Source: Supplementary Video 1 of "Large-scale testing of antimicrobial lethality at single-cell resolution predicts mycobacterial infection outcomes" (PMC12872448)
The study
The authors immobilise mycobacteria in thin agar pads in multiwell plates, add antibiotics, and use live-cell imaging and automated analysis to follow the viability of single bacteria over time.

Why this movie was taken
It illustrates the image analysis workflow. Mycobacterium abscessus (strain not stated for this video) is exposed to imipenem at the study's high concentration (75.4 µg/ml). Propidium iodide (PI) in the pad enters cells whose membrane is disrupted and serves as a proxy for death. Four panels show the same field: A, raw brightfield with PI fluorescence in red; B, segmentation, lines marking cell borders; C, viability classification, white = classed viable, red = classed dead; D, tracking, each colour a track identity (red here does not mean dead). 100x objective; scale bar 10 µm. The printed clock runs from 00:00 to 72:00 h over 217 frames, about 20 min per frame if evenly spaced (interval not stated for this video).

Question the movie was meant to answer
Can individual bacteria be segmented, classified and followed during imipenem exposure, and does their PI status change, and if so when and in how many cells?

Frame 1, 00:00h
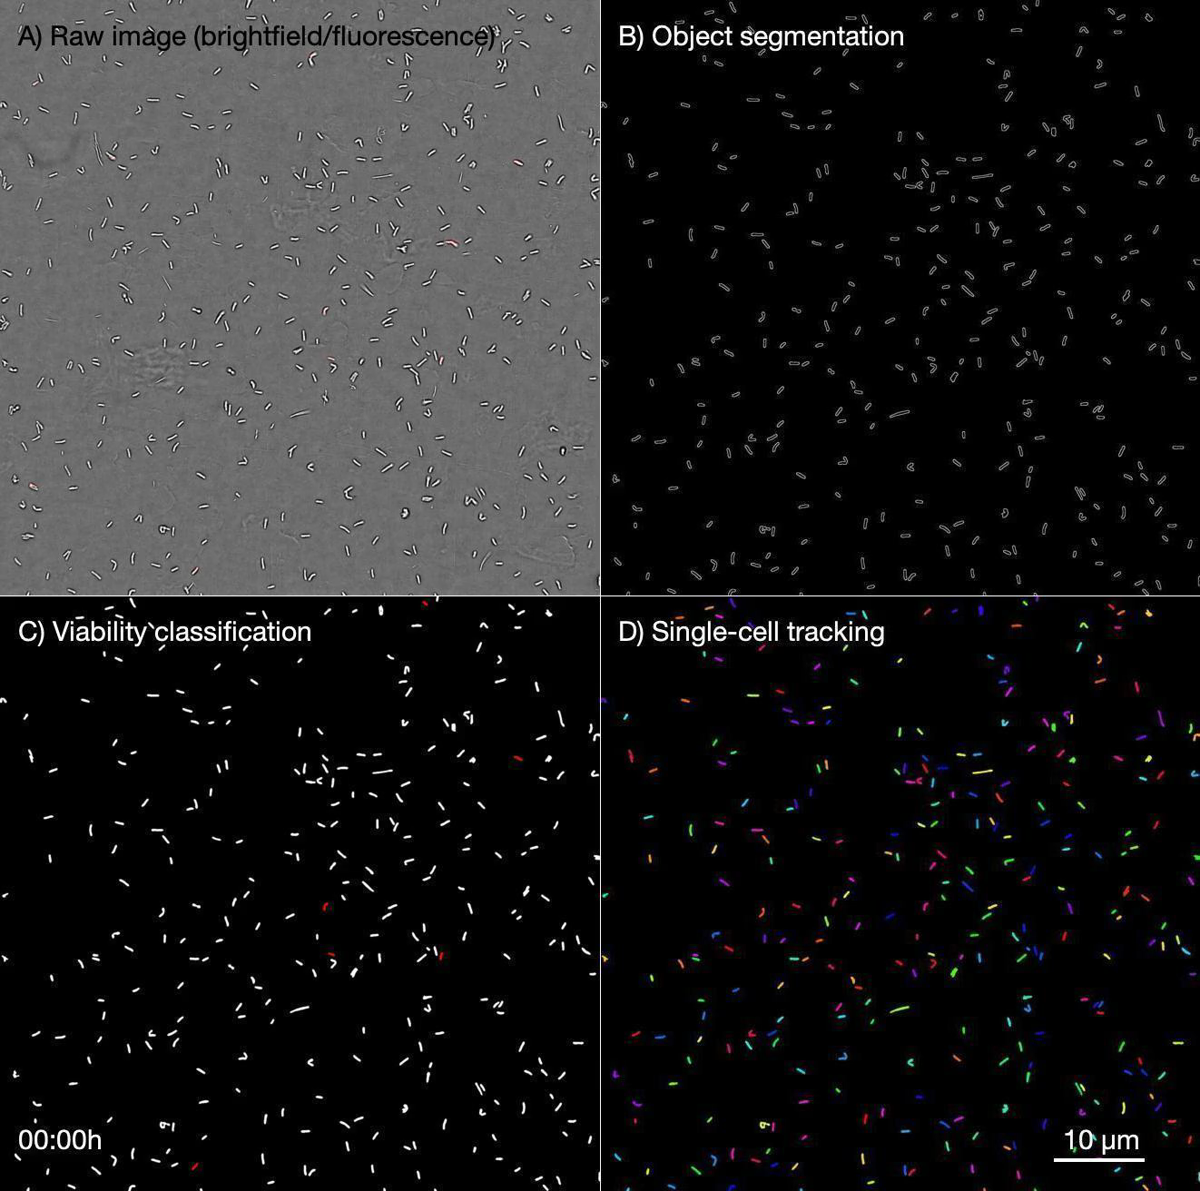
These are several hundred *Mycobacterium abscessus* cells, held in an agar pad so each rod can be followed in place. A mycobacterium normally grows by inserting new wall at its poles, beneath a waxy mycolic acid outer layer. Its peptidoglycan must resist turgor, and is known to be cross-linked by both D,D- and L,D-transpeptidases. Imipenem acylates enzymes of both classes, so growing cells should go on cutting their wall without properly re-linking it. The experiment asks which cells then lose membrane integrity, and when. Propidium iodide (PI) reports that loss, because it is largely excluded by an intact membrane and fluoresces on binding nucleic acid inside. It is a proxy: a cell can stop growing, or be doomed, while still excluding PI.

At 00:00 h almost all the cells exclude PI and are classed viable. They are mostly short, separate rods, with some bent or V-shaped pairs, probably sisters still hinged after the snapping division typical of mycobacteria. Only about half a dozen scattered cells are classed dead, most likely damaged before imipenem could act, in culture or during preparation. A few PI-positive cells in the raw image, including one elongated cell, seem absent from the classified set, so that count is a slight underestimate. One frame cannot show whether the PI-negative cells are growing.

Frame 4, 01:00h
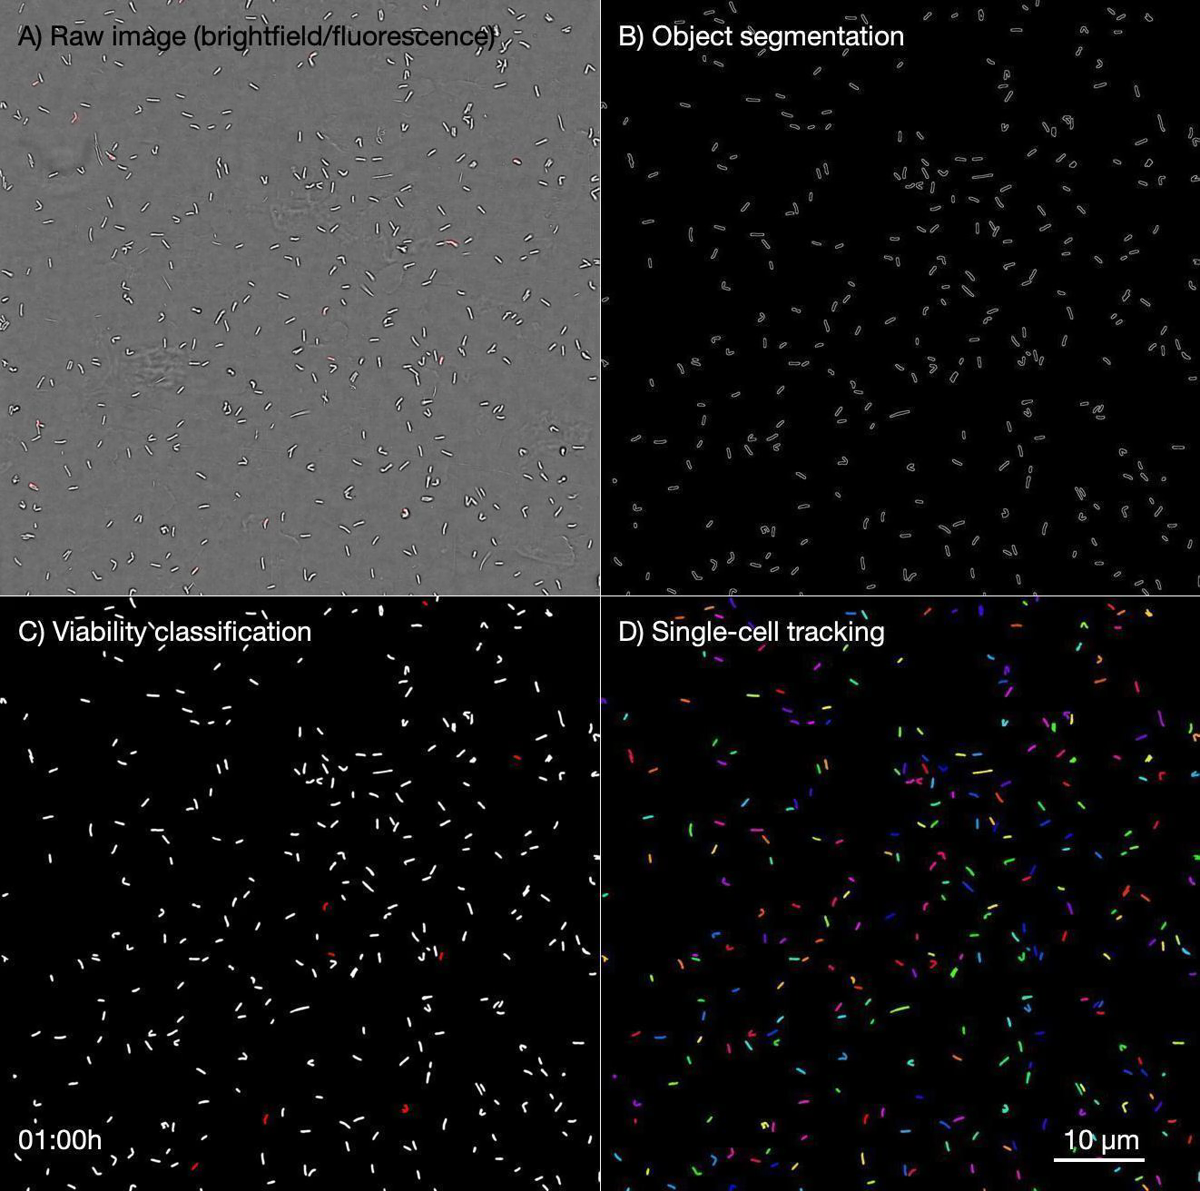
In the first hour of imipenem the cells are still growing and dividing, and nearly all keep their membranes intact. About eight straight rods snap into V or hook shapes by 01:00 h, and rods that stay straight are already slightly longer, by roughly 5%. In *M. smegmatis* such V-snapping is a fast mechanical break between daughters whose septum is already built (PMC4999543), so these cells are probably finishing divisions begun before the drug acted. A bend at a weakened midcell wall is the alternative. The snapped cells still exclude PI, so separation itself does not open the membrane.

A few scattered cells have let PI in. Two cells classed viable at the start, both in the lower part of the field, are now classed dead; one of them is compact and curled. About three more turn PI-positive in the raw image without appearing in the classified set, so the classification slightly undercounts. All keep a visible outline, so PI entry here does not mean the cell has burst.

Such early, isolated deaths could be cells with the most active wall synthesis, or cells already damaged that only now admit enough dye; without an untreated control the two cannot be separated. A delay before widespread PI entry would fit wall damage that must build up before the membrane fails.

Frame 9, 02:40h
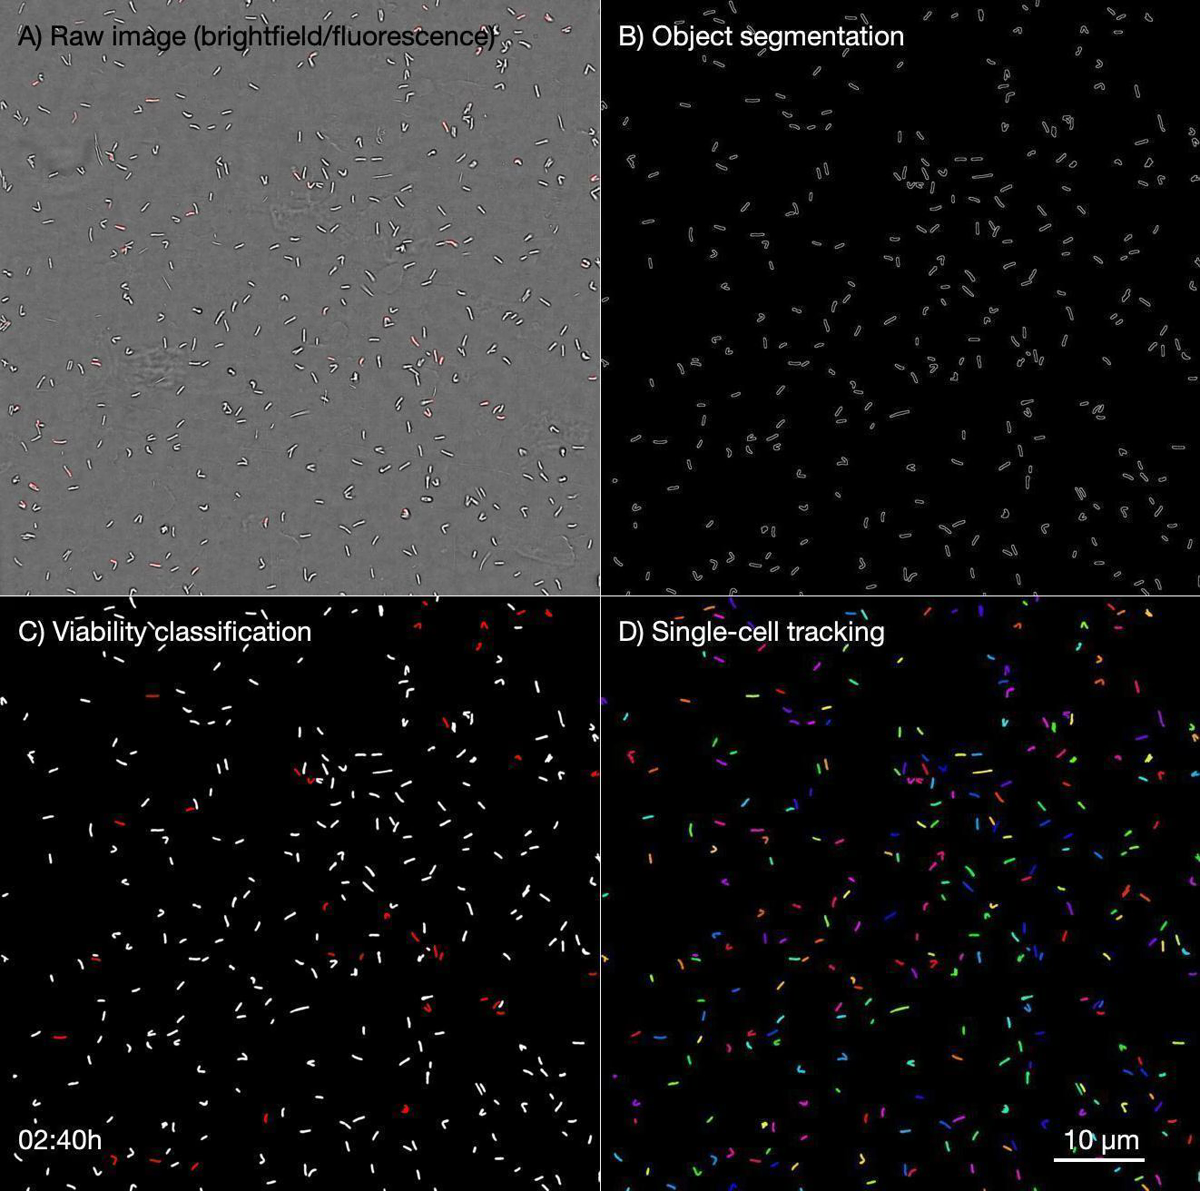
Membrane failure is now spreading through the population: cells classed dead rise from about eight to roughly thirty, about a tenth of those classified. New deaths accumulate frame by frame, with more after 02:00 h than before. Most earlier PI-positive cells stay positive, as expected for lasting permeabilisation. The accelerating losses favour a developing drug effect over damage from preparation alone, though without an untreated control, stress from imaging or the pad cannot be excluded.

At the same time the cells are still visibly growing and separating: about twenty more straight rods snap into V or hook shapes in this interval, the most so far, and straight rods lengthen by about another tenth. Imipenem therefore has not yet stopped elongation, and the new wall laid down is probably poorly cross-linked while cutting continues, until turgor strains the membrane enough to admit PI. A few rods admit PI within an hour of snapping, but most newly snapped cells still exclude it.

The dying cells keep their outlines, so the membrane becomes leaky without visible lysis. Dead cells often lie beside PI-negative neighbours that presumably see similar drug, so cells probably differ in growth stage, wall synthesis or drug uptake.

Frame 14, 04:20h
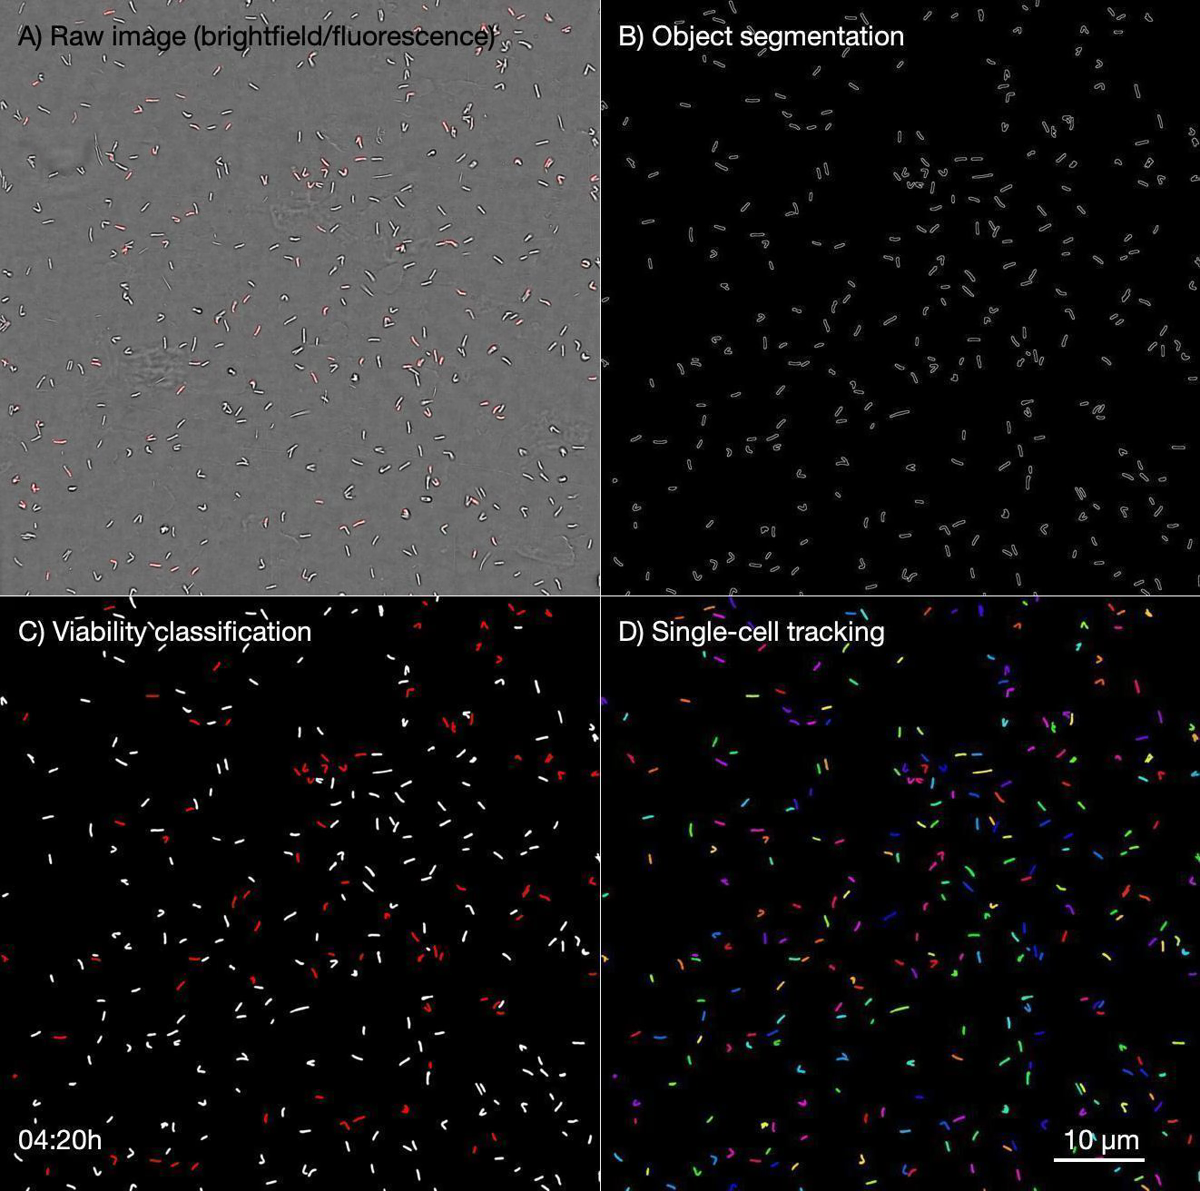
Membrane failure is accelerating: cells classed dead rise from about thirty to roughly seventy-five, around a quarter of those classified. This interval adds nearly twice as many deaths as the equally long one before, from fewer survivors, so each remaining cell's risk has risen. That fits damage building toward a failure threshold better than a constant chance of death, though slow drug or PI entry could also contribute.

Deaths occur across the field, but a patch of neighbouring cells above centre becomes almost entirely PI-positive. Several of its rods snapped into V or hook shapes between 00:40 and 03:20 h and admitted PI within minutes to a little over two hours. These could be related cells caught at the same stage of division, or cells sharing a local condition; elsewhere, dead and PI-negative cells still sit side by side. Dead cells keep their rod or V shape, so no bursting is apparent.

Division is now slowing, with about seven new snaps across the field against about twenty before, and the straight rods lengthen by only a few per cent more. Imipenem is therefore probably bringing growth to a halt as damage peaks, although lack of further division after transfer to the pad could contribute.

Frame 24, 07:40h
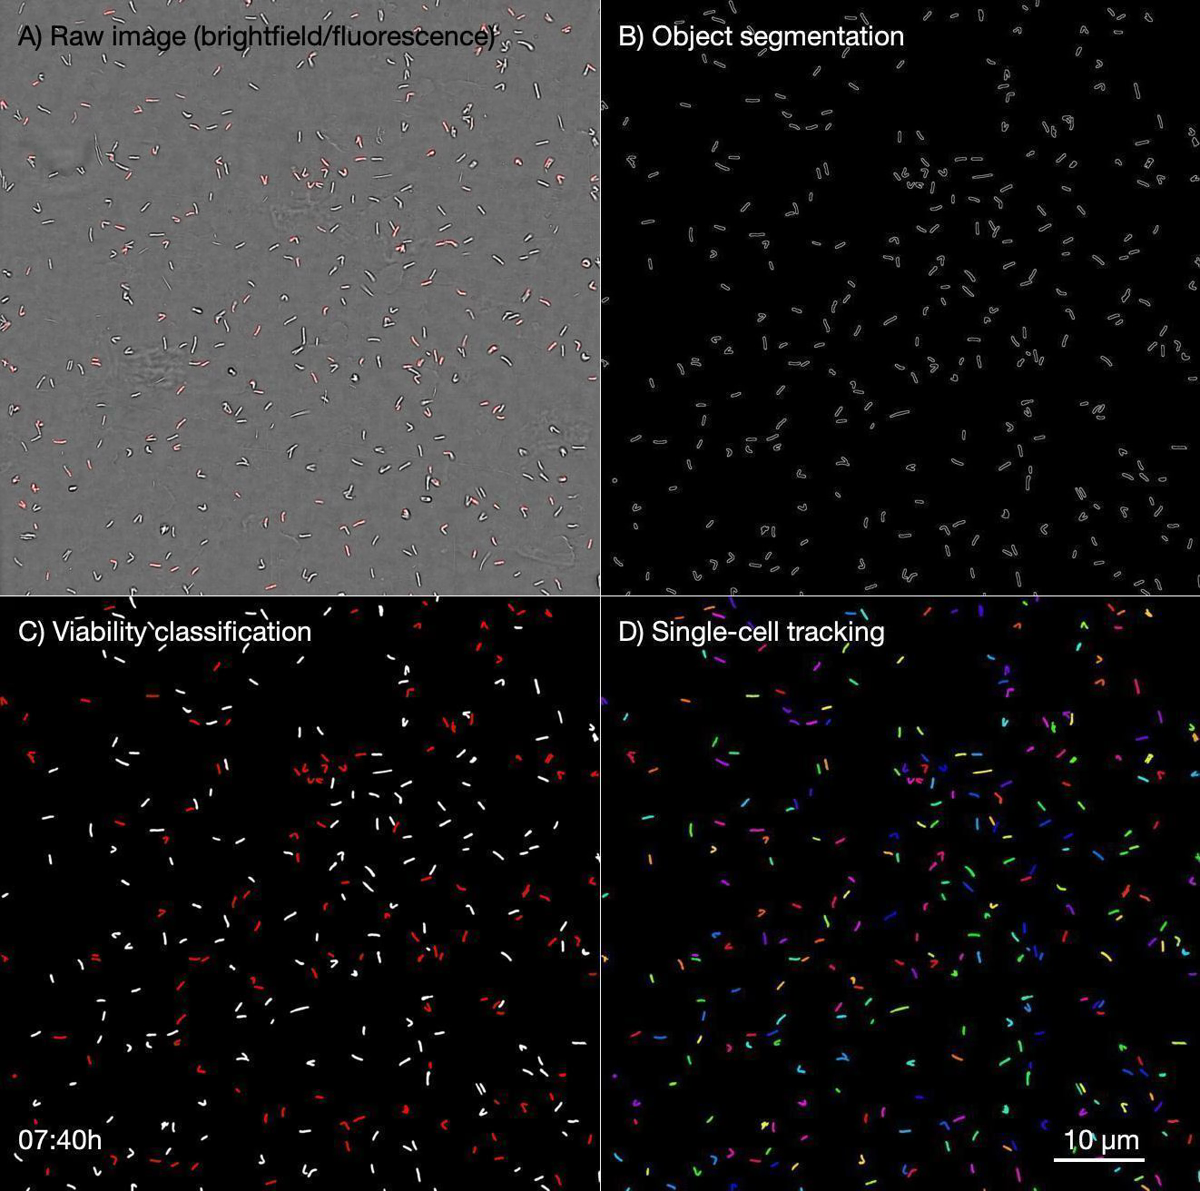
Membrane failure continues but no longer accelerates: cells classed dead rise from about seventy-five to roughly 105, more than a third of those classified. This interval is twice as long as the last yet adds fewer deaths, so each survivor's risk has fallen. That weakens my earlier idea of a whole population heading together toward a failure threshold. More likely, a vulnerable subset failed first, leaving cells that are less active in wall synthesis, take up less drug or tolerate wall damage better. Imipenem is also known to degrade in warm media, so falling exposure could contribute.

The last PI-negative members of the patch above centre have now let PI in, while many rods just beyond it still exclude PI. Such a sharp contrast favours shared cell state or very local conditions over a broad drug gradient.

Growth has nearly stopped in most cells: straight rods have levelled off at about a fifth longer than at the start, and only about three more snap into V shapes. A few behave differently. One rod left of centre is now over one and a half times its starting length, and another near the centre is also lengthening, both without separating, so blocked division with continued elongation is likely there. Dead cells keep their outlines.

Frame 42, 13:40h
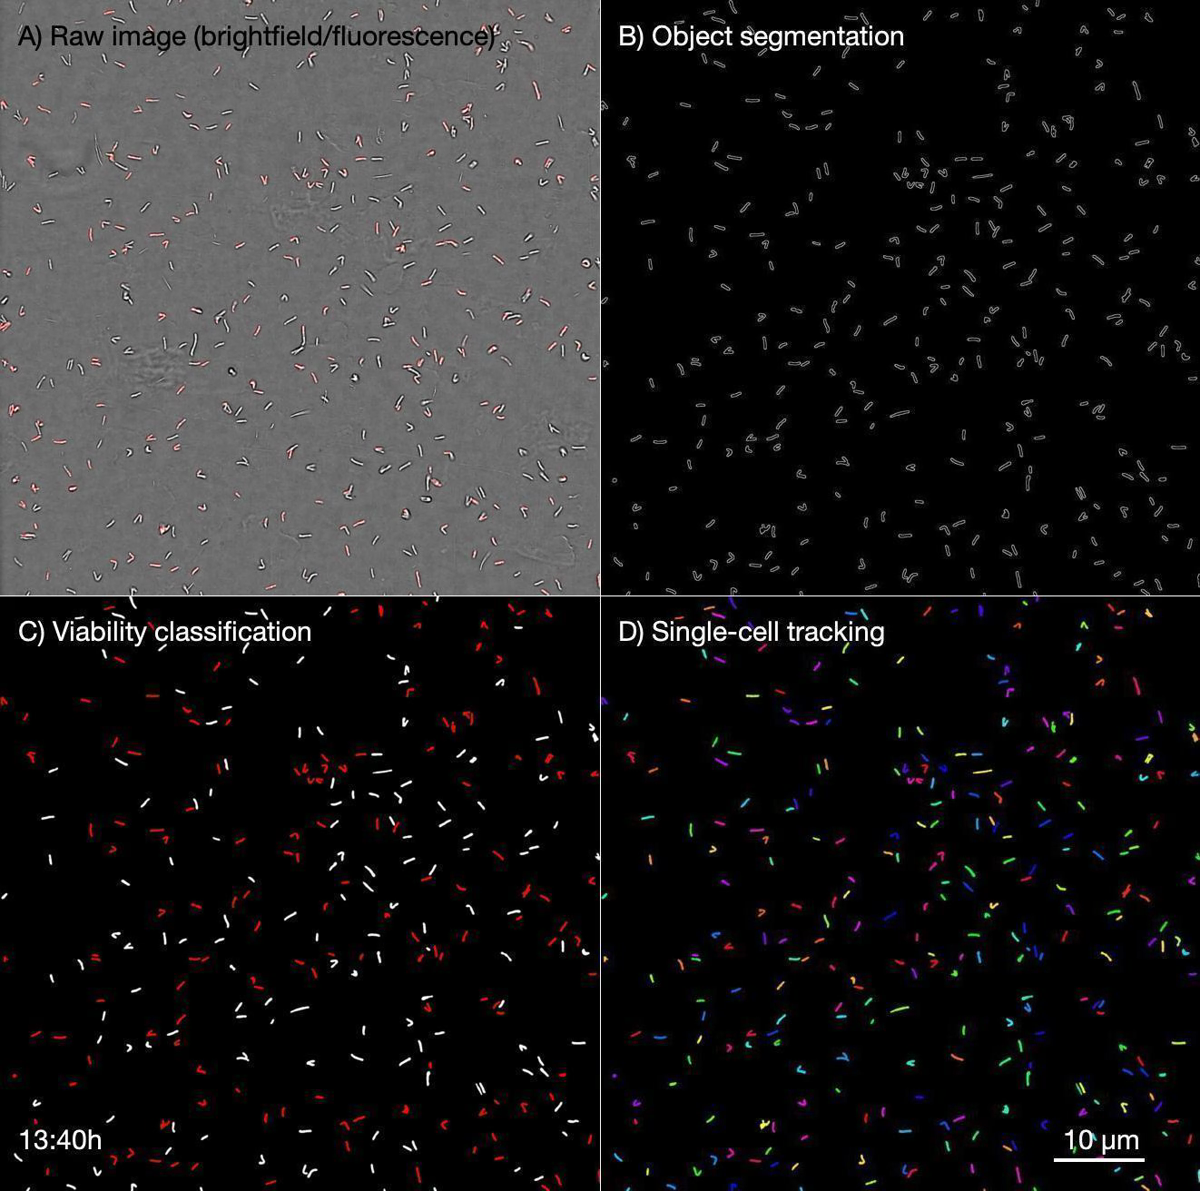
Membrane failure continues as a slow trickle: cells classed dead rise from about 105 to roughly 133, close to half of those classified. These thirty or so deaths are spread over six hours, so each survivor's risk has fallen again. This fits the earlier idea that the most vulnerable cells failed first, but declining imipenem activity could produce the same slowing. Deaths have not stopped, so the survivors are not uniformly protected.

New PI entry is scattered among both straight rods and bent cells, including one long rod near the top right. Many rods right of centre still exclude PI, beside the patch that died early, so local differences in cell state or conditions seem to persist.

Most survivors no longer lengthen, and the last few clear snaps come by about 09:00 h, so growth is arrested in most cells. The two elongating rods are exceptions. The one left of centre reaches more than twice its starting length and still excludes PI. The one near the centre also doubles, until one end lets PI in at about 10:00–10:40 h and its lengthening stops; the far end stays PI-negative, so septa probably divide the filament. Imipenem is known to turn *M. abscessus* into filaments (PMC11823594), so these cells are probably still building wall but failing to separate. Dead cells keep their outlines.

